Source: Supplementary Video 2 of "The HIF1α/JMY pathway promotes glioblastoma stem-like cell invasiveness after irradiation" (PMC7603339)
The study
The authors use time-lapse videomicroscopy, invasion assays and grafts into mouse brain to study the motility of human glioma stem-like cells, lines derived from patients with high-grade gliomas, and how ionizing radiation affects it.

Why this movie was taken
It is part of the basic description of the two lines used; this one is TG16 (the companion movie is TG1N). Cells kept as tumorospheres in serum-free stem cell medium were dissociated and plated on laminin; recording began 24 h after plating. No irradiation or drug is mentioned for this movie. The image is greyscale, apparently transmitted light, with no fluorescent marker described. It was acquired as a mosaic with a 20X objective on a Nikon A1R microscope; the straight vertical and horizontal shading boundaries appear to be seams between tiles, not separate conditions. The legend says one image every 10 min over 240 min, but the file has 132 frames, more than that would give, so the real timing is unsure. No clock or scale bar is visible.

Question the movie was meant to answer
What shape do TG16 cells have on laminin, and how, if at all, do they move over time?

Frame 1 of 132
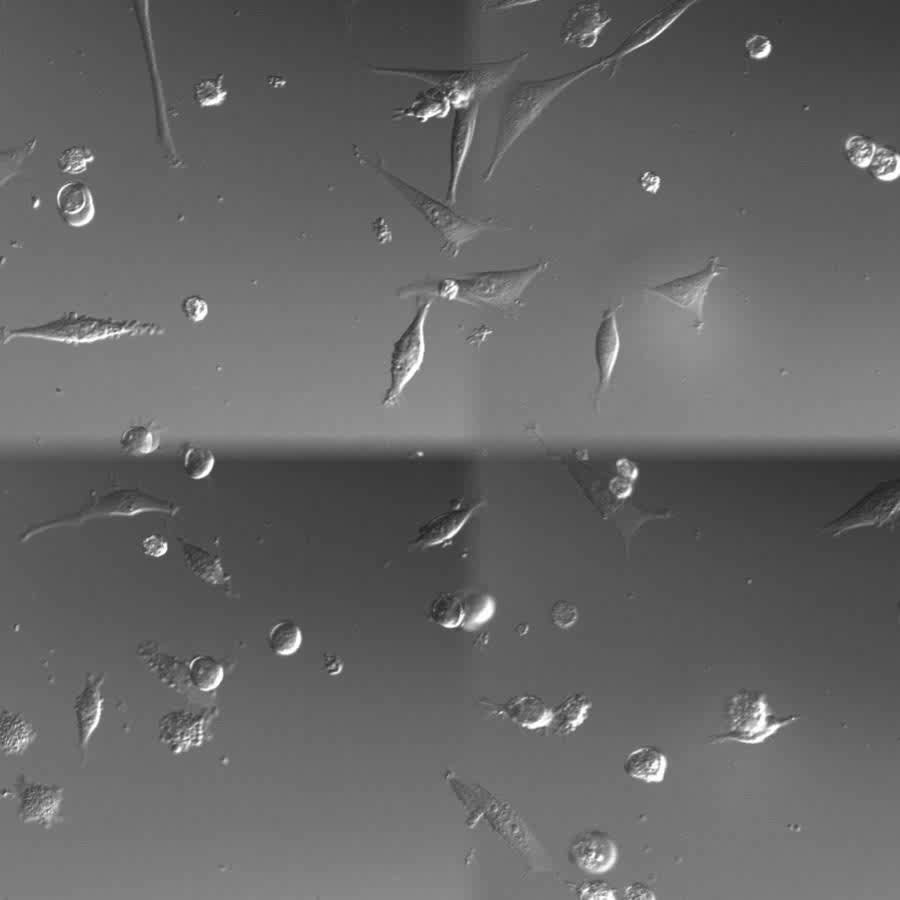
These TG16 cells are patient-derived glioma stem-like cells that have been moved from floating spheres, where they hold on to one another, to single-cell life on laminin, a basement-membrane protein found around brain vessels. In other glioma cells, laminin-binding integrins such as α6β1 link this substrate to actin. Rac-driven actin polymerization then pushes the front forward, adhesions give traction, and myosin II pulls up the rear. The movie asks which shape TG16 cells adopt and whether they actually travel.

About a day after plating, the population is sparse and mixed. Many cells have adhered and elongated: some are bipolar spindles with a thicker body and tapering processes, while others are flat and triangular, with thin sheets drawn between two or three pointed attachment sites. Such shapes suggest tension between adhesions and a mesenchymal mode of movement, but one frame cannot show direction or speed. Other cells remain round and smooth, and could be poorly attached, preparing to divide, or detaching. Several rough, granular bodies and small fragments are probably dying cells and debris from dissociation. Most spread cells have open laminin around them, although a few touch or overlap, so individual migration should be possible to follow.

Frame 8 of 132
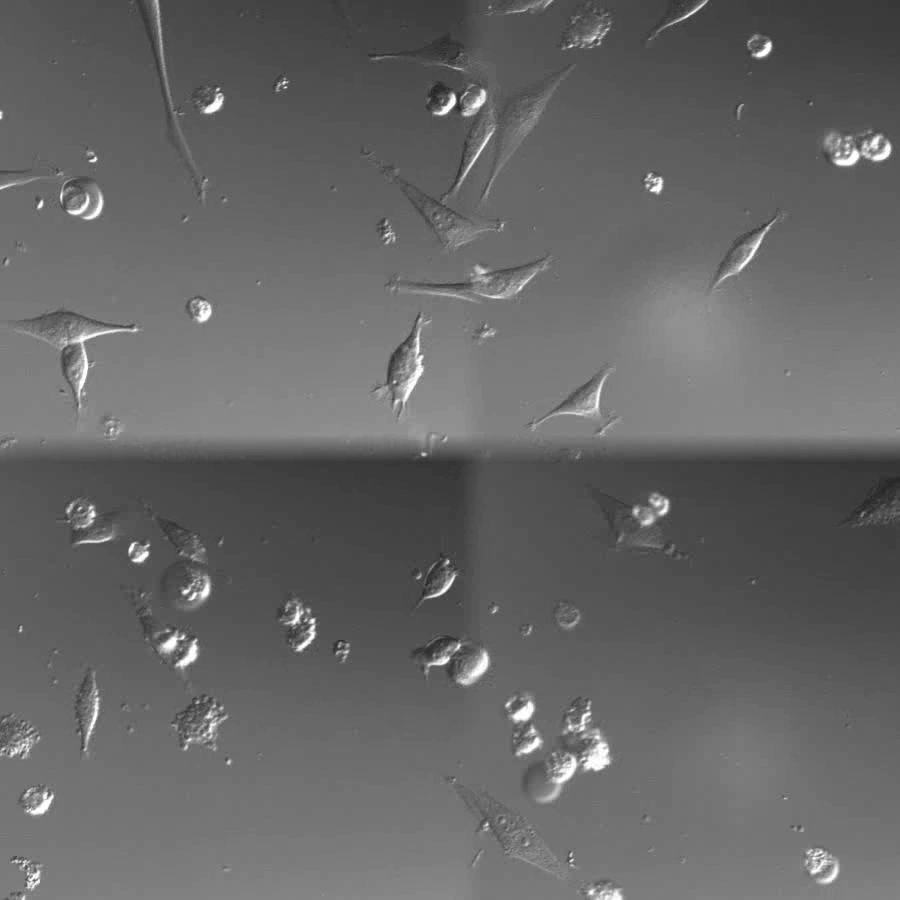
TG16 cells are motile here, and they travel by repeatedly remaking their shape. The triangular cell beside the lone spindle released one of its corners, became bipolar and advanced along its new long axis. The spindle moved the opposite way, then broadened into a triangle. Triangle and spindle therefore look like phases of one cycle: a triangle has competing protrusions, and the winner probably sets direction once the others detach. Motility is uneven, since other well-spread cells barely shifted while neighbours moved about a body length.

One adherent cell withdrew its processes, stayed smooth and round for several frames, and was then replaced by two smaller, rough bodies. A smooth round cell farther left gave a similar pair. Both look like mitosis, with blebbing daughters, so at least some round cells are probably dividing.

I should also revise the reading of rough bodies as mostly dying: one spindle turned compact and rough, then elongated again in place, so roughness can be reversible.

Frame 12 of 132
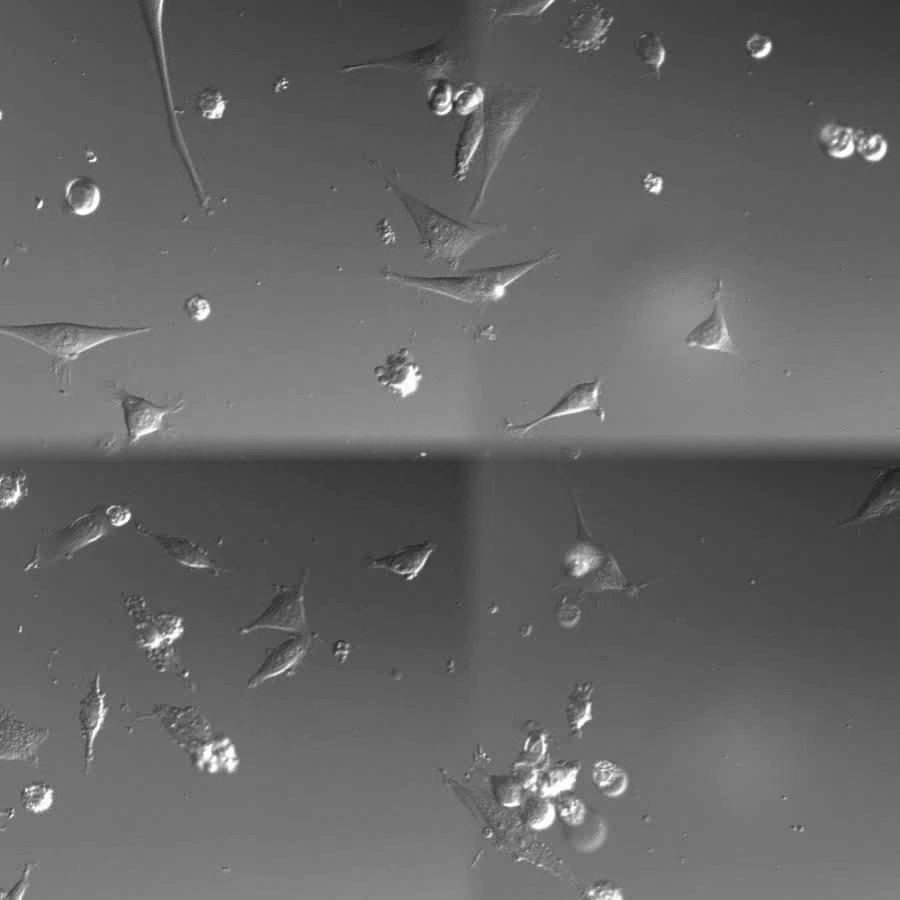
Two cells have probably completed division and gone back to crawling. The blebbing pair left of the rounded cluster separated, smoothed out and spread into a triangle and a spindle, which makes mitosis much more likely than death for that pair. Blebbing fits strong cortical contraction as daughters leave mitosis, before new integrin adhesions let them flatten.

Rounding is also part of ordinary movement here. The small cell beneath the wide bipolar cell let go, became compact and spiky, moved about a body length and respread as a triangle. Another single cell rounded with short processes, then elongated without dividing. Such cells probably release most adhesions, contract and choose a new axis.

A crawling cell in contact with a smooth round one moved with it into the cluster, perhaps towing it. Cell–cell adhesion left over from sphere growth could hold this group together, though chance collisions could also explain it. The lone upper spindle cell is now strongly blebbing; recovery, division and death all remain possible.

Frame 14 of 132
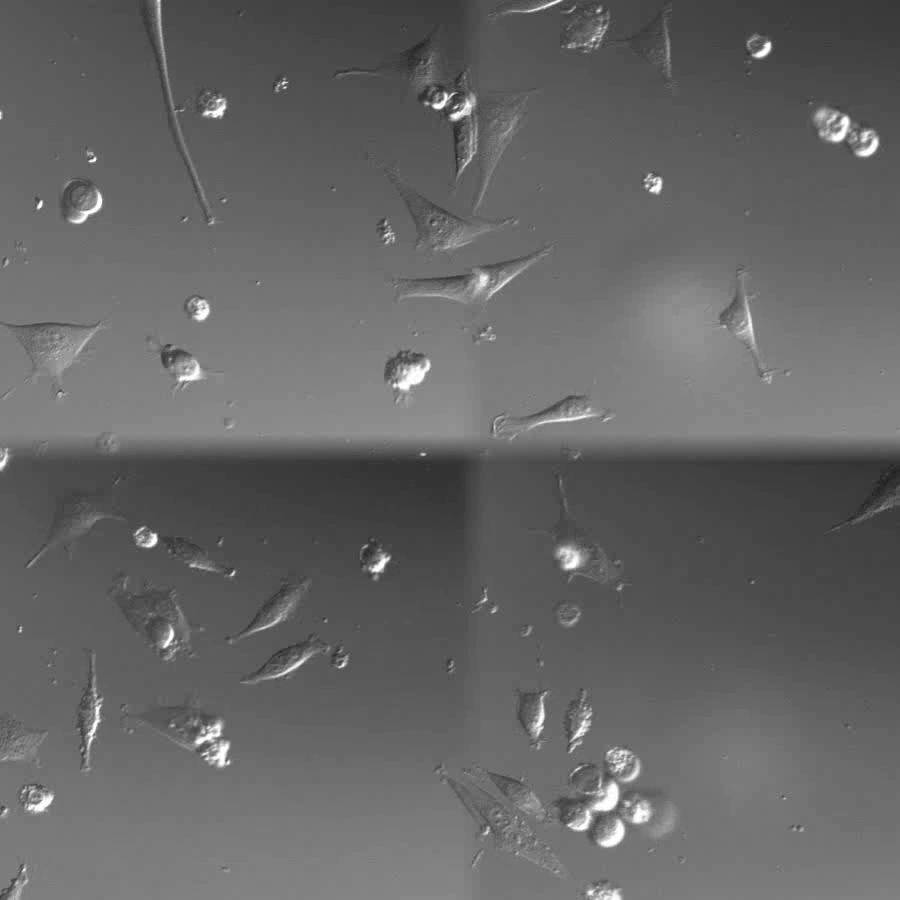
Adherent TG16 cells are breaking away from the cluster while its rounded members stay together. Two cells emerge on its near side: one quickly becomes a triangle and stretches alongside the large flat cell, while the other goes from rough and blebbing to a smoother short spindle. The rounded group shifts the opposite way as a unit, so its cells probably grip one another more than the laminin. The crawlers' contacts with the group are evidently reversible, perhaps because integrin traction overcomes weak cell–cell adhesion.

Other cells keep changing shape in both directions. Near the upper edge, a compact tailed cell spreads into a thin triangle. The isolated triangle on the opposite side from the cluster's crawlers draws out into a spindle, while the wide bipolar cell at the far left becomes triangular. Another spindle lengthens, then collapses into a blebbing ball within one frame, suggesting that adhesion loss with cortical contraction can be faster than stable spreading. The blebbing upper cell has not recovered; its fate remains open.

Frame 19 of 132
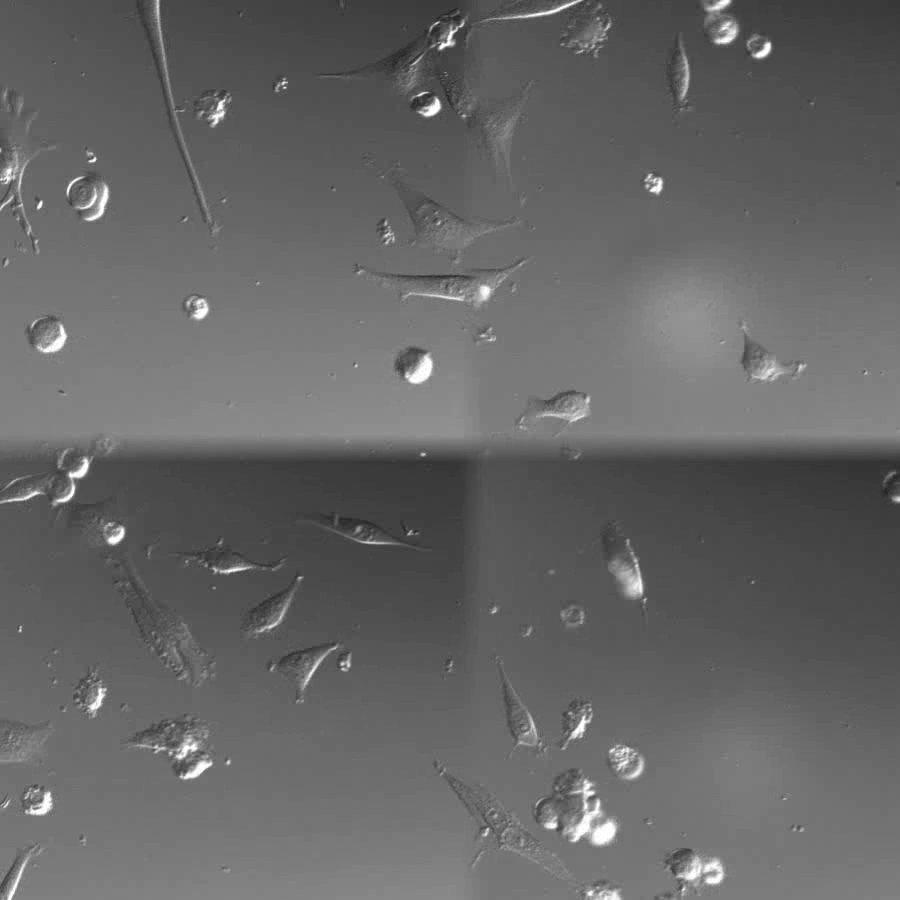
Blebbing is clearly reversible in these cells. The rough ball in open laminin beyond the pair of spindles puts out short spikes, becomes triangular and stretches into a long spindle by frame 19. Its cortex probably contracted while adhesions were lost, then actin-driven protrusion and new integrin contacts took over. The rough cell beneath the wide bipolar cell instead becomes a smooth sphere, which could be mitotic rounding or weak attachment. The far-left triangle narrows over several frames, then rounds within one, so the same question applies.

Contact with the cluster works both ways, which tempers my earlier "breaking away": the crawler beside the large flat cell turns back, touches the group and is no longer separate. The group also reorganizes, briefly sending out a spindle, so it is not simply a fixed aggregate.

Not all displacement is crawling: the round pair at upper right shifts several diameters without spreading, probably drifting loosely attached.

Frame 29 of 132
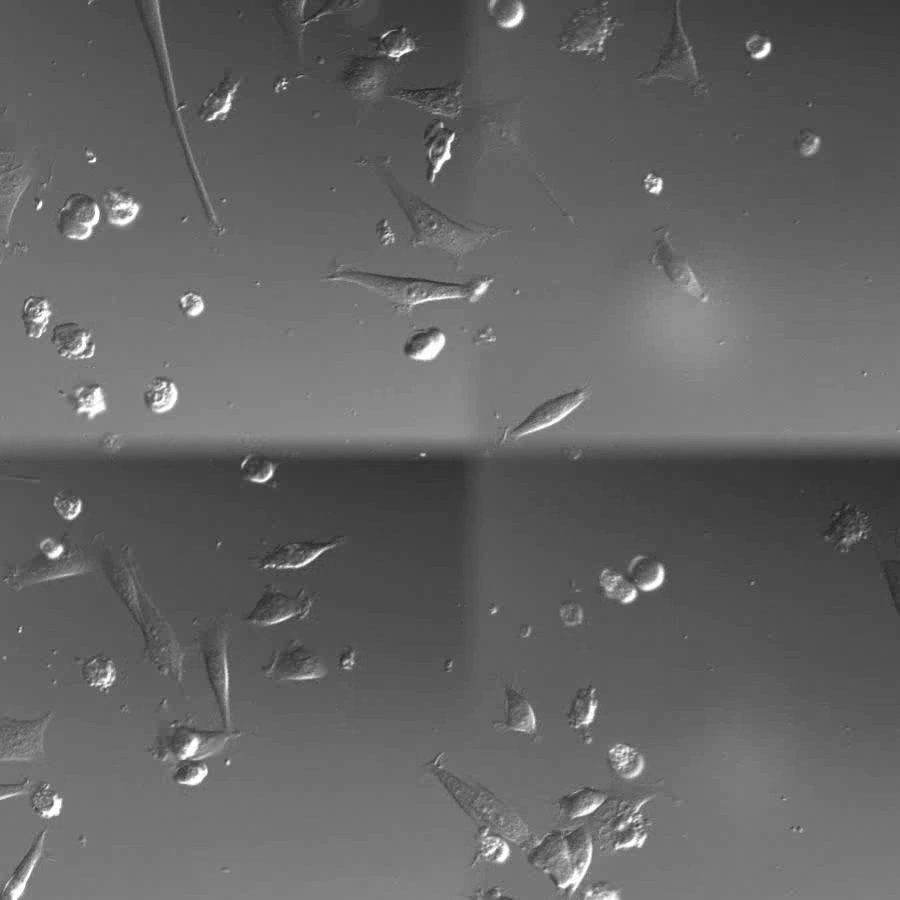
Division and crawling are now running side by side. The smooth round cell at the far left stays spherical through frame 23, then is replaced at 24 by two rough, blebbing bodies that remain close together, which makes mitosis the likely reason for its rounding. The sphere beneath the central wide bipolar cell lengthens at 24 and is deeply cleft into two unequal lobes at 25, yet is one rounded body again from 26 to 29. It may have begun cytokinesis and then lost the furrow, or simply blebbed strongly; separated daughters would settle that.

The rounded cluster has changed most: its members flatten, put out spindles and draw a thin sheet onto the laminin. My earlier idea that they grip one another more than the substrate held only temporarily; adhesion seems to be shifting toward integrins.

At lower left, a large flat mass resolves into two spindles, one of which peels away. It was probably two aligned cells, since two flat cells already lay side by side there in frames 2–3. Meanwhile, the isolated triangle travels a couple of body lengths, alternating between triangle and spindle, and the blebbing cell beside the long process elongates, again showing reversibility.

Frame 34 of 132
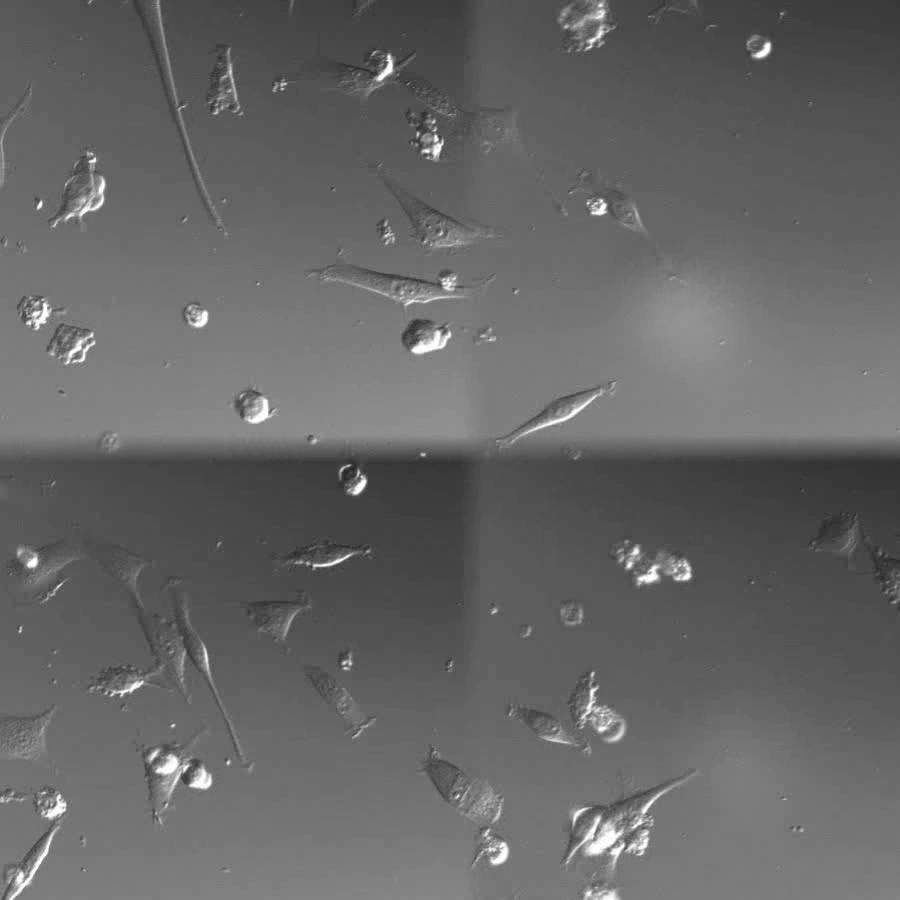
Some TG16 cells now advance by hopping: they let go, round up, send out processes and briefly elongate again. At the far left, a rounded cell moves against a rough neighbour, leaves as a spindle, compacts beside the small round body, elongates, then ends farther on as a ball with short spikes. Another round cell nearby alternates similarly and shifts sideways. Recurrent spikes argue against drift alone; weak adhesion plus actomyosin contraction probably permits fast release, with brief protrusions restoring grip. Roundness alone is therefore weak evidence for mitosis.

Division remains likely in the right-hand round pair: its smooth member is abruptly replaced by blebbing bodies, leaving about three. By contrast, the cell beneath the central wide bipolar cell stays one body and becomes blebby, so the cleft seen at frame 25 did not yield separate daughters.

The isolated migrating cell keeps the heading it took after its earlier turn, reaches a small rough body that had not moved until then, and shifts together with it, apparently pulling it along. The clustered cells still spread, extending a long process onto open laminin.

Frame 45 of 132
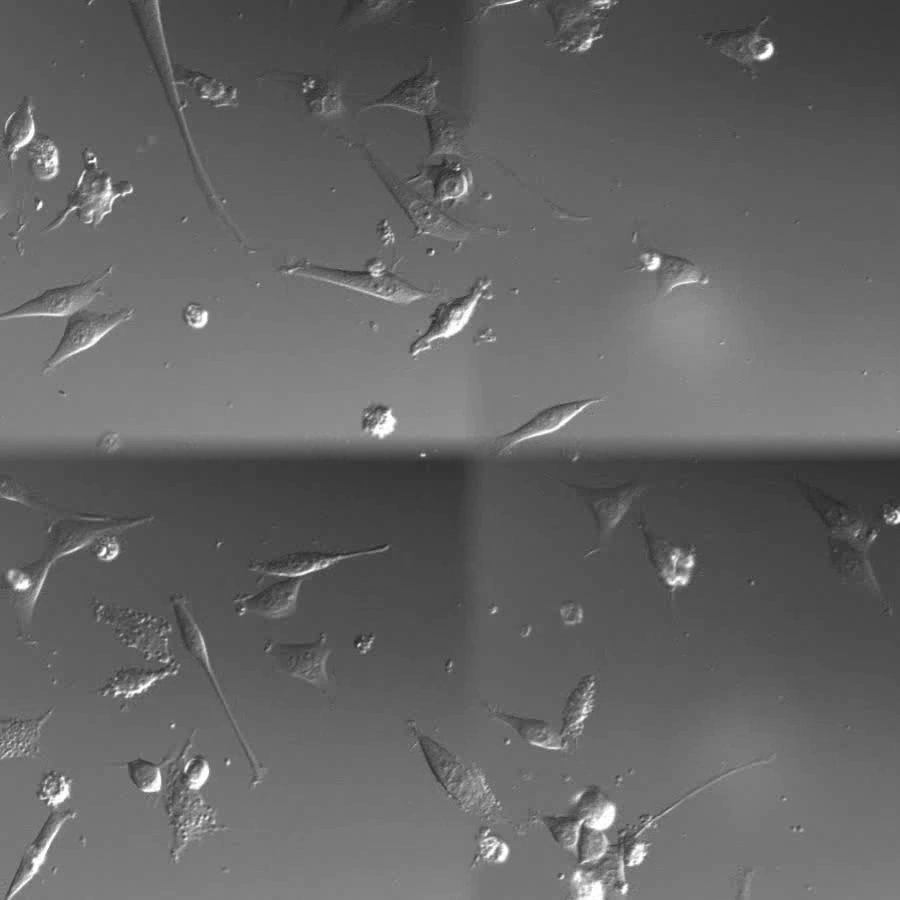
Several blebbing balls reattach over this interval, as expected if cortical contraction relaxes while integrin contacts grow. At the far left, the two rough neighbours flatten within a few frames and finish as similar spindle-triangles side by side, strengthening the case that they are daughters. Two cells also spread from the blebbing group at right, leaving rough material beside them, which makes division there more likely too. By contrast, the cell beneath the wide bipolar one contracts, rounds again and respreads as one spindle, so its earlier cleft was either a passing shape change or a cytokinesis that regressed.

The isolated migrating cell turns back and the small rough body stays at its rear, which supports towing. One clustered cell stretches a thin process far onto open laminin, while neighbours round up again: the cluster's spreading was partly reversible. Elsewhere, several flat cells become pebbled without rounding, from surface blebs or perhaps vacuoles; stress is possible.

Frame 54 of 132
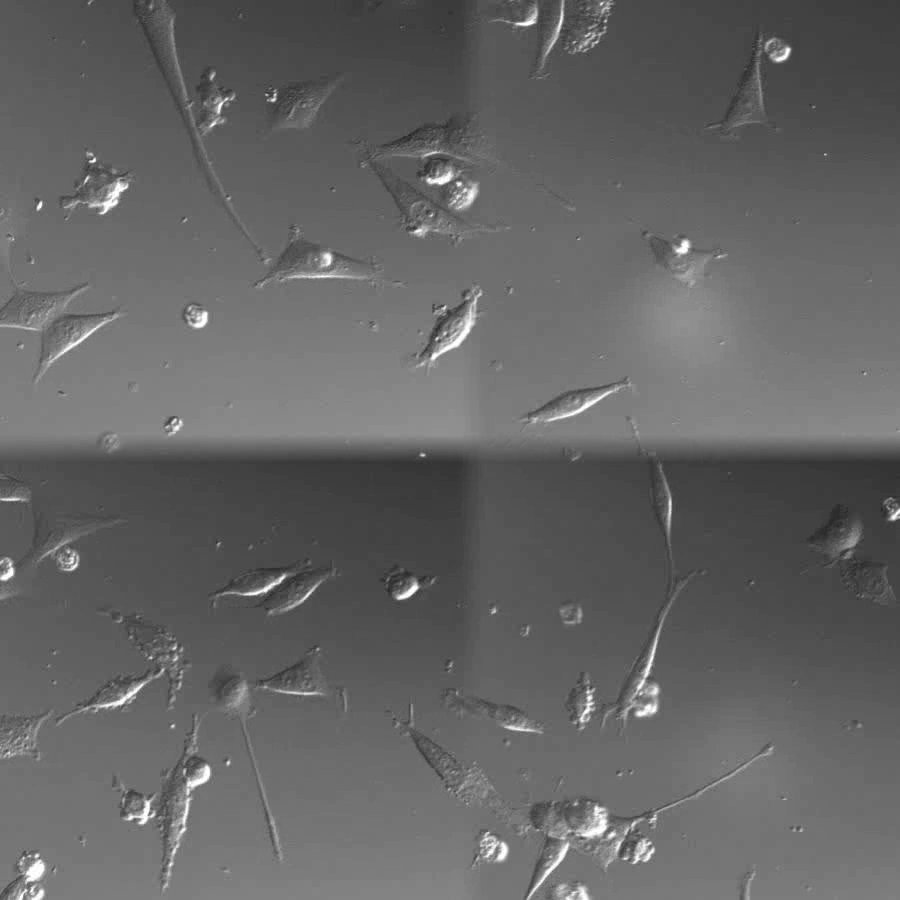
Renewed contact between two TG16 cells on the right ended in stretching and separation. These are the two cells that spread from the blebbing group, already joined by thin links around frames 41–43, and they touch again at 48–49. The triangle becomes a spindle, their bodies then pull apart, leaving a thin link and finally two long spindles joined nearly tip to tip. This resembles contact inhibition of locomotion, in which touching cells repolarize away from each other, with residual adhesion resisting. If they are sisters, an incompletely cut bridge could do the same, and a shared pull toward open laminin, or chance, would look alike. The rough bodies travel with the lower cell, another probable case of towing.

Pebbling looks changeable: the large pebbled cell at lower left draws out into a narrower spindle, with a smoother surface around frame 51 and pebbles again at 54, which argues against irreversible damage. A formerly isolated blebbing ball spreads briefly, rounds, and shifts several diameters with spikes reappearing, so it is probably hopping.

The long-tailed spindle advances, then its body rounds within about a frame while its process persists; detachment or early mitosis is possible. The cluster's long process barely moves, so strong extension need not produce travel.

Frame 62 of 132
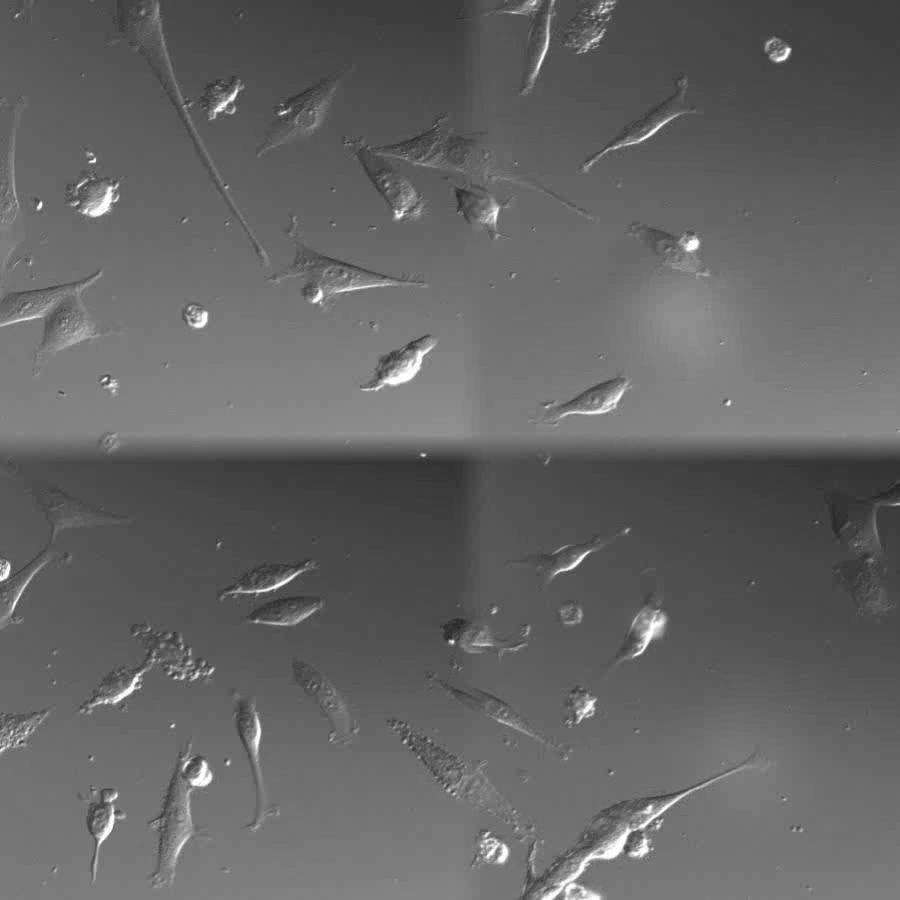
The tip-to-tip pair on the right breaks its link, but the upper cell does not simply leave: it broadens at the side facing its neighbour, touches it again, then compacts and re-elongates along a new axis. This second withdrawal strengthens the contact-inhibition reading, though the return shows that any repulsion is brief.

The long-tailed cell's rounded body flattens again as one cell while its process persists, so temporary loss of adhesion fits better than mitosis. In the cluster, rounded cells flatten and align along the long process. I should correct my last note: the process may have been an anchored track or traction line that bodies follow later. The hopping ball also shifts, then spreads.

At upper right, a triangle becomes a spindle and leaves its round neighbour in place, so contact does not always mean towing. One pebbled cell at lower left now resembles a heap of blebs; it may be dying, so pebbling is not always harmless.

